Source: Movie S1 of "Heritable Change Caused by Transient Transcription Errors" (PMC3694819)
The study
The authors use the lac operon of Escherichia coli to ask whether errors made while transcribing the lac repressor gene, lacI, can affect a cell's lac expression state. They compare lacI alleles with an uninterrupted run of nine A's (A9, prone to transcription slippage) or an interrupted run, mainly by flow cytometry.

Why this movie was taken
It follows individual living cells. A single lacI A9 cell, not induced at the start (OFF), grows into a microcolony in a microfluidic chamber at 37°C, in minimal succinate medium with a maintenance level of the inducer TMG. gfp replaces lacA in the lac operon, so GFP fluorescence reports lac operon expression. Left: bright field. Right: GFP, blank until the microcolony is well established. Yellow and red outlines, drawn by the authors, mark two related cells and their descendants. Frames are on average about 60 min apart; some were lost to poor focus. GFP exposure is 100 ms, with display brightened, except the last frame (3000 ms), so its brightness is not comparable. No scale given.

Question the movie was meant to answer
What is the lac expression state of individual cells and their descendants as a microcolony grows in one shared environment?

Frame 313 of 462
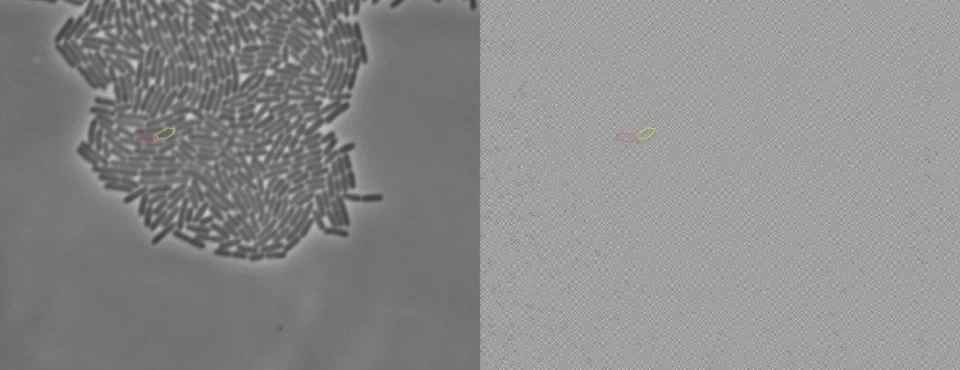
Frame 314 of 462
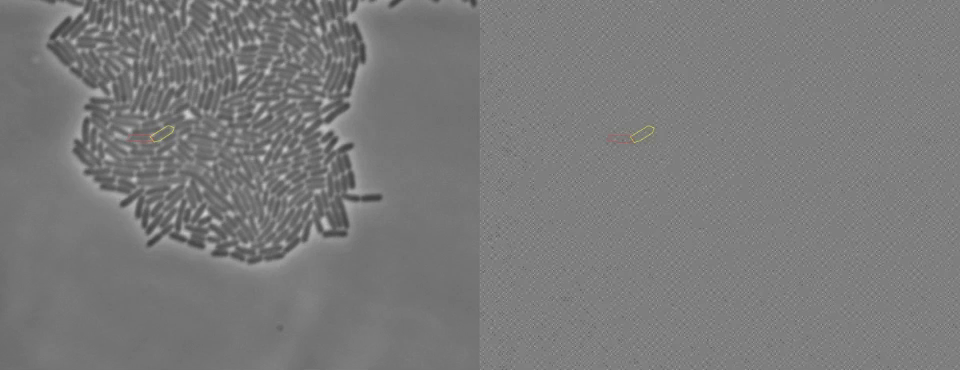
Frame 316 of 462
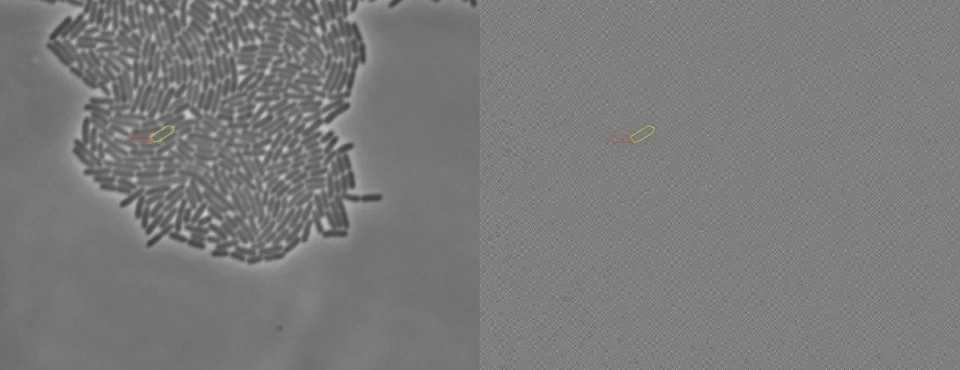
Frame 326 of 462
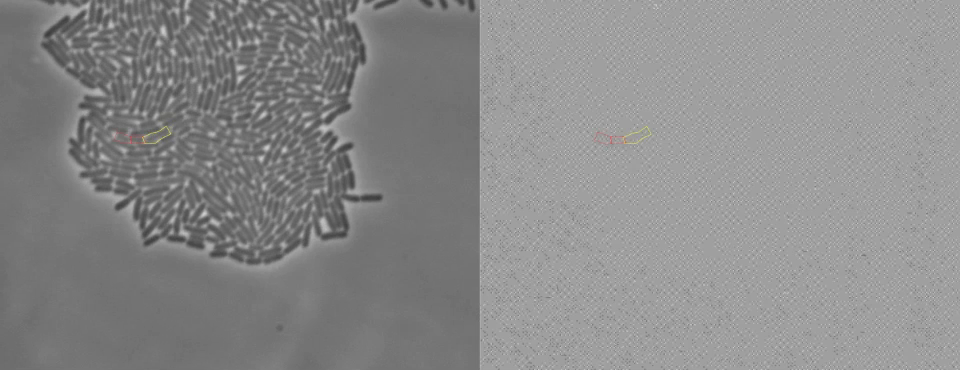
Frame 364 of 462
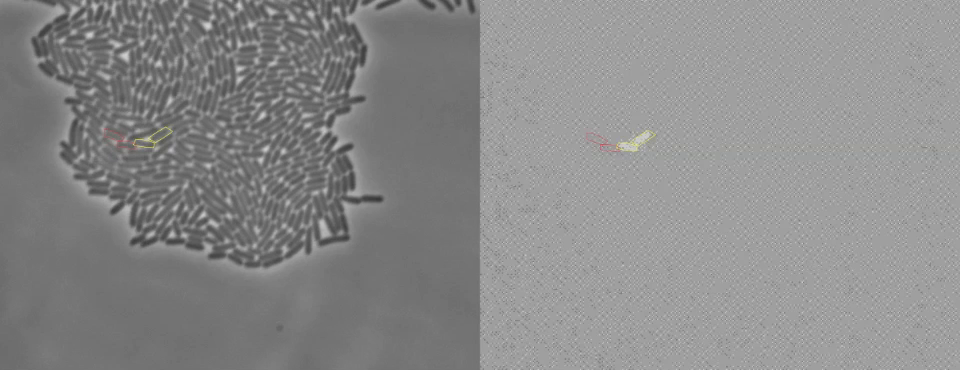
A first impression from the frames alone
Both daughters light up together, placing the lapse of repression in their still-dark mother. Seen: no GFP is visible in the inner sister at 326. At 339, the first sampled time point after her division, faint GFP is present and seems clearer in the daughter nearer the colony edge. By 352 both daughters are filled. Inference: two independent lapses at once are unlikely, so the mother probably passed LacY, mRNA or immature GFP to both. The commitment would then precede visible GFP by up to a generation. The uneven first signal may reflect uneven partitioning that the permease loop then evened out. Coarse sampling limits the timing.

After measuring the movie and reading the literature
Both daughters of one cell switch on together
In a bacterial colony, one cell with no visible lac reporter divided and both daughters were faintly glowing at the next hourly image, so the switch most likely began around that division, an event the authors already picture as one cell and its line turning on.

A lac-OFF cell can flip to a stable ON state if repression lapses long enough for the permease to start its feedback loop. The finding asks when the lapse happened, because both daughters of one cell seem to light up together. The decisive tests, minute-scale imaging and many back-tracked sister pairs, cannot be run here: there is one outlined event in the paper's one movie.

What is seen holds, in 2 of 2 daughters. Each hourly image is repeated for about 12 frames, so three images matter. At 326 the undivided mother is no brighter than OFF cells outlined in red, nor is either half of her. At 339, outlined as two cells, both exceed each of 1000 random patches (+3.7 outer, +5.4 inner; an OFF cell reads -3.7). At 351 both are filled, and at 364 they match (+34.8, +33.7). The authors' figure without outlines shows a streak in each. One detail fails: the daughter nearer the edge is not brighter at 339 (difference -1.9, p 0.33). So there is no measured unevenness for the permease loop to even out.

A single lapse shared by inheritance is the best reading, about 75%, but it is inference. Few cells light up in the whole field, so two unrelated lapses in sisters within an hour are improbable, and touching red cells stay dark. What was handed on is untested.

The stronger claim, commitment up to a generation earlier, is not supported over a later one. 'Dark' means below the threshold of a 100 ms, dithered, stretched image; a second cell suggests, roughly, that visibility starts near 5% of the clone's later level. An operon opening within the last hour could give the same pictures. Inherited low repressor followed by separate lapses remains possible; the authors mention such dilution. The second cell brightened while it looked undivided, so it says nothing about sisters, and Figure 2A offers only stills.

The paper already contains the event. The legend says the yellow cell changes from OFF to ON and its descendants are ON. Figure 2B shows this division: 'a recently divided cell is just becoming ON', then 'the now separated cells have become ON'. Paired mother-daughter switching is documented in Candida with many pedigrees (PMC9162332), and inherited lac proteins carry memory in E. coli (PMC4177670). The observation is real and ordinary; only a one-event timing argument is left over.

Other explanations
Exclusive alternatives to the 75% reading:
1. Commitment much earlier in the mother's life, up to a generation before visible GFP: about 12%. For: not excluded; she lived about four hourly intervals. Against: nothing requires the delay; her own sister's (red) line is dark, so it likely did not precede her birth.
2. A low-repressor state inherited by both daughters, each then losing repression on its own: about 10%. For: the paper says dilution of old repressor by partitioning may be needed. Against: both visible within the same hour at similar levels; but n = 1.
3. Two unrelated lapses, a local inducer pocket, display artefact or glare from one daughter: about 3% together. Against: rarity; dark touching cells; two streaks at 339 also in Figure 2B without outlines.
Within the best reading, the mother may already have been weakly ON at 326, below the 100 ms threshold; this cannot be separated.

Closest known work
PMC3694819 (source, opened): same event, pictured and assigned to one cell and its descendants; left over is only the timing argument and the daughter-level measurement.
PMC9162332 (opened by passages), nearest outside paper: Candida white-opaque switching starts in mother-daughter pairs activating Wor1 together, one example of four cells synchronously, with pedigrees that also include mixed fates; different organism and circuit, many events.
PMC4177670 (opened by passages): in E. coli, lac proteins passed at division limit phenotypic memory; fluctuating sugars, not spontaneous switching.
PMC10359894 (opened by passages): mother-to-daughter memory of mar promoter state in E. coli.
PMC2652393 (opened by word search): same group's earlier lac switching paper; the search matched only its reference list.
PMC1964776 (Kaufmann 2007): not available; a lead from memory only.
Left as new: nothing established; an n = 1 timing inference.

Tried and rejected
Uneven first signal between daughters: difference within noise and of opposite sign (p 0.33). Hidden signal in the mother or in one of her halves: none above OFF cells, limited sensitivity. Second switching cell as a counterexample: it looks like one elongated rod, and its earlier division was not traced. Light at the top edge at 326-339 and in the last image: cut by the frame edge, unusable. Figure 2A as a sister-pair test: stills only. Automatic outline segmentation lost polygons, so hand polygons were used; a first polygon set without masking gave higher 339 values (+7.7, +8.2) because yellow outline pixels leaked in, so the masked values are preferred.

